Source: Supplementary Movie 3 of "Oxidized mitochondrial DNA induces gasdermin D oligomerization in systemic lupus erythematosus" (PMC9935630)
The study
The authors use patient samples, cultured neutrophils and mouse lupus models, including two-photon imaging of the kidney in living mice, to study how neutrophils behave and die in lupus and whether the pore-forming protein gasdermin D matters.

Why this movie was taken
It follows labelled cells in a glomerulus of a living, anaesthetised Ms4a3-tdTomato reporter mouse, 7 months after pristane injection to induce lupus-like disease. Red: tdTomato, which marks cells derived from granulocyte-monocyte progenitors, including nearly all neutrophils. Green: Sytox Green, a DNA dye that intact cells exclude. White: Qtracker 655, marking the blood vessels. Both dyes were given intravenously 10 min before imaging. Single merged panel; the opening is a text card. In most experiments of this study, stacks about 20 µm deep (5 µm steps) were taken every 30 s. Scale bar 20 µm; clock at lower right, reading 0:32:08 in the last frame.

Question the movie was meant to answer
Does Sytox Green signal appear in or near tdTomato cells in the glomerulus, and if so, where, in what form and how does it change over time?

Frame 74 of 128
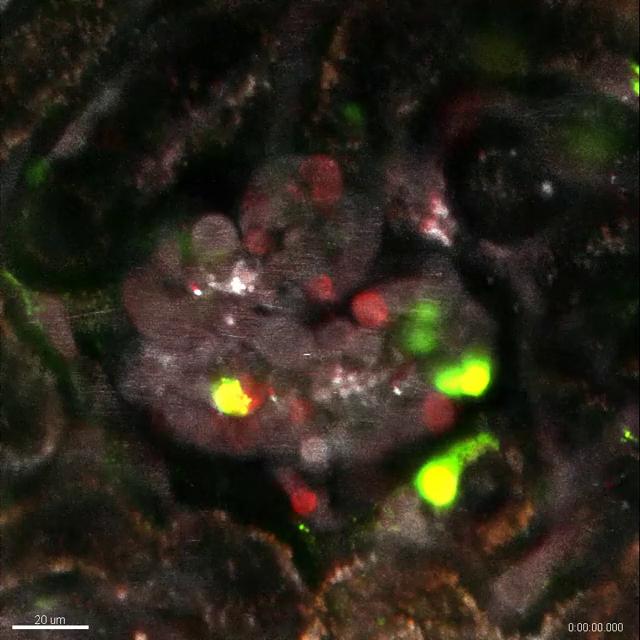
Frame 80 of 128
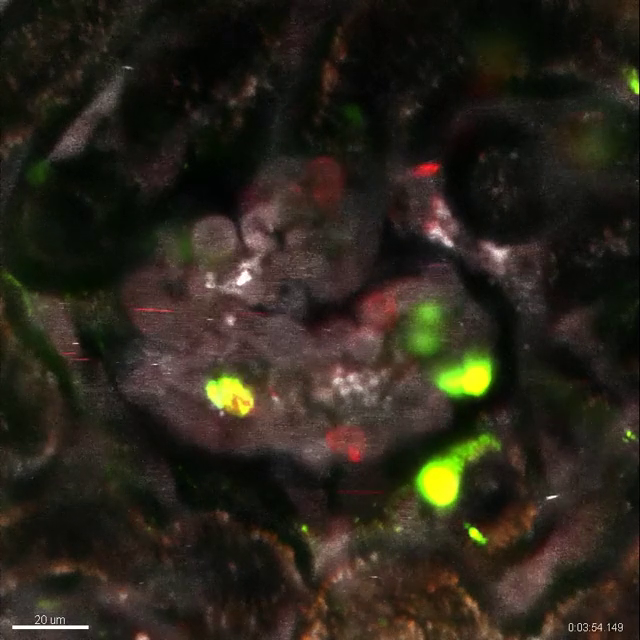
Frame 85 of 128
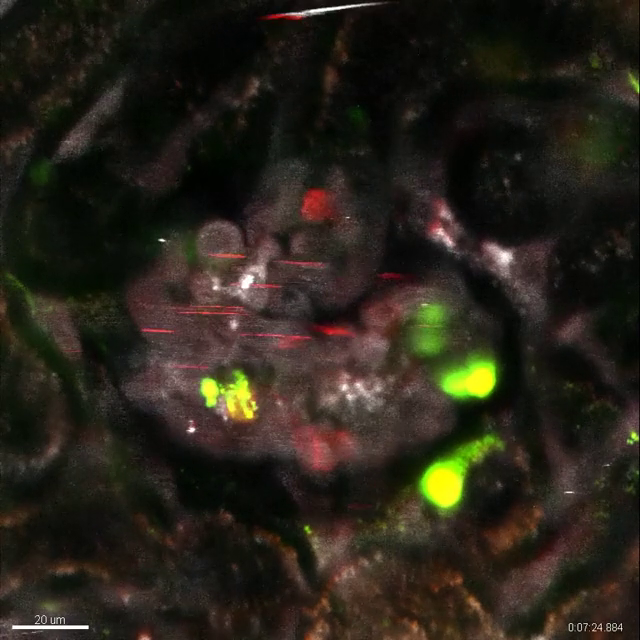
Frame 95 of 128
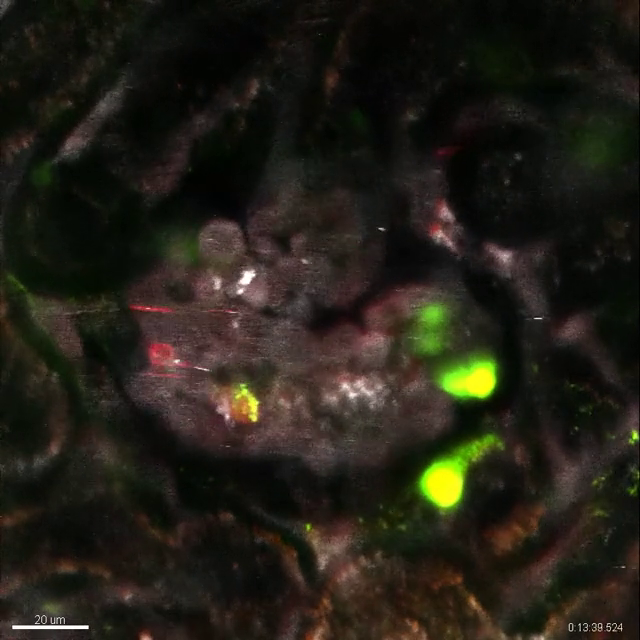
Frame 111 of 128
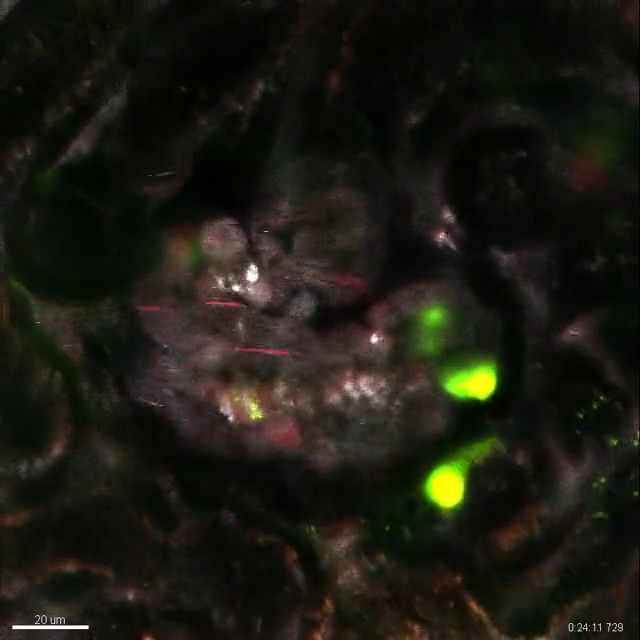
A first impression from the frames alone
An intact tdTomato cell sits against the freed DNA lobe just before the lobe disappears. Seen: at 8:58 a Sytox-negative tdTomato patch lies beside the separated lobe, and at 10:55 it appears to touch it. By 13:39 lobe and patch are gone and a rounded tdTomato cell sits at the tuft's edge, roughly 10-15 µm away. The notes explain the loss mainly by flow. Inference: a neutrophil or tdTomato-positive monocyte may have dislodged, dragged off or engulfed the DNA body. The lobe's rounding before it vanished would also suit a membrane-wrapped or engulfed piece. The edge cell shows no obvious Sytox, which argues against simple intact uptake and leaves mechanical dislodging more likely. Flow alone remains possible.

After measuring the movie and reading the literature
Passing cell left before DNA lobe vanished
In the one event filmed, a live red cell came up against a glowing DNA-filled lobe shed by a dying cell in a mouse kidney filter, but the bright cell was out of view 47 seconds later while the lobe stayed for at least 94 seconds before vanishing between two scans, so the film does not support removal by that cell and does not show what did remove it.

What cannot be tested comes first: this is one lobe lost once, in a merged movie without separate planes, and the lobe was never caught leaving. The cause of its loss is inferred.

In this lupus-model glomerulus a dying tdTomato cell splits and sheds a Sytox-bright lobe about 7 µm across. The first reader saw an intact tdTomato cell against the lobe at 10:55, then neither at 13:39 but a red cell at the tuft edge, and suggested that the cell dislodged, dragged or engulfed the lobe.

The contact is real in projection: a Sytox-negative cell abuts the lobe at 10:55. The sequence is not as described, because three displayed frames lie in between. At 11:42 and 12:05 the bright cell has left and the lobe is whole. Fig. 2e prints a scan that the movie leaves out, at 12:29; there the lobe is still bright, with no bright tdTomato cell touching it. At 12:52 it is gone. So the lobe outlived the contact frame by at least 94 s and vanished within one 23 s scan interval. It also survived an earlier near visit at 8:58, so 2 of 2 bright visits left it in place.

The edge cell is a weak suspect. It is absent at 12:52, appears at 13:39 about 10 µm from the old site, and stays for minutes. Nothing tracks it back to the 10:55 cell, and it shows no Sytox in 6 of 6 frames.

Some measurements go against a simple passer-by. A dim red patch lies within 1.6-1.9 µm of the lobe at 11:42 and 12:05; a similar patch is there in many frames, but an out-of-focus cell is possible. A red patch about 10 µm away at 12:52 could be a cell that passed in the unseen interval. Such visits are common: 13 of 34 frames have one in the preceding three frames. No green streak marks the departure.

Other Sytox cells held position and size through the loss, so whole-field drift or defocus is unlikely. Detachment into flow remains the best account: red streaks show fast flow across this tuft.

The paper already reports nuclear split, release and about 10 min persistence, without discussing the loss in the passages read; its supplementary information PDF was not opened. Movies 4-6 held no comparable lobe. The proposed link rests on skipped frames, and I score it low.

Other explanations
1. Another tdTomato cell knocked it loose in the unseen 23 s. For: a red patch is centred about 10 µm away at 12:52, and the dim patch is near in frames 92-93. Against: nothing bright touches the lobe at 12:05 or 12:29; 13 of 34 frames (38%) have a visit within the preceding three displayed frames anyway. About 13%.
2. The lobe alone moved out of the imaged depth. For: no streak seen. Against: nothing specific; z-planes not available. About 10%.
3. The 10:55 contact weakened its hold and it failed later. For: order of events. Against: no jump; drift was faster before contact than after and stopped by frame 93. About 5%.
4. Digestion or lysis in place. Against: no shrinkage trend or dimming (saturated). About 5%.
5. Engulfed by the edge cell. Against: 0 of 6 frames (95-100) show Sytox in it; its identity with the touching cell is unproven; the lobe at 12:29 is angular rather than smoothly round, which weakens the rounding argument. Uptake with dye loss, or by an unlabelled phagocyte, is not excluded. About 3%.
6. Whole-field drift or defocus. Against: steady landmarks. About 2%.

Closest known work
Nearest, opened: PMC9935630 (source), same cell; split, release and about 10 min persistence are reported. What is left beyond it is only the timing of lobe loss (12:29-12:52) relative to a passing cell, which is a negative.
PMC4389265 (opened, passages): Sytox-stained NETs in liver sinusoids, anchored partly via VWF and degraded by DNase; different organ, no compact lobe, no removal by a cell.
PMC8298094 (opened, passages): zebrafish pioneer neutrophils release DNA-containing balloons and debris; similar compact fragments, but at a wound, not in capillary flow.
PMC10897202 (opened, passages): EVs and NETs in liver sinusoids; no lobe removal.
PMC3898614 (abstract only): Ly6C-low monocytes scavenge within kidney capillaries and remove debris; makes uptake plausible, none is seen here.
PMC1716176, PMC10787834 (abstracts only): neutrophils can clear dead neutrophils.
PMC10909409 (abstract only): neutrophils and monocytes are normally retained and migrate in glomerular capillaries, so passing contacts are expected.

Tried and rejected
Engulfment: Sytox in the edge cell, none in 6 of 6 frames. Drift or focus: landmarks stable. Catching the lobe in flow: no green streak in frames 93-95 from a detector that does pick up the small streak at frame 100; this counts against flow as well as against drag. Coincidence: strong red visits to the contact site at frames 76, 77, 88, 91 and 101. Other movies: an automatic search for ended green tracks was noisy (threshold crossings, drift) and gave no usable comparison.

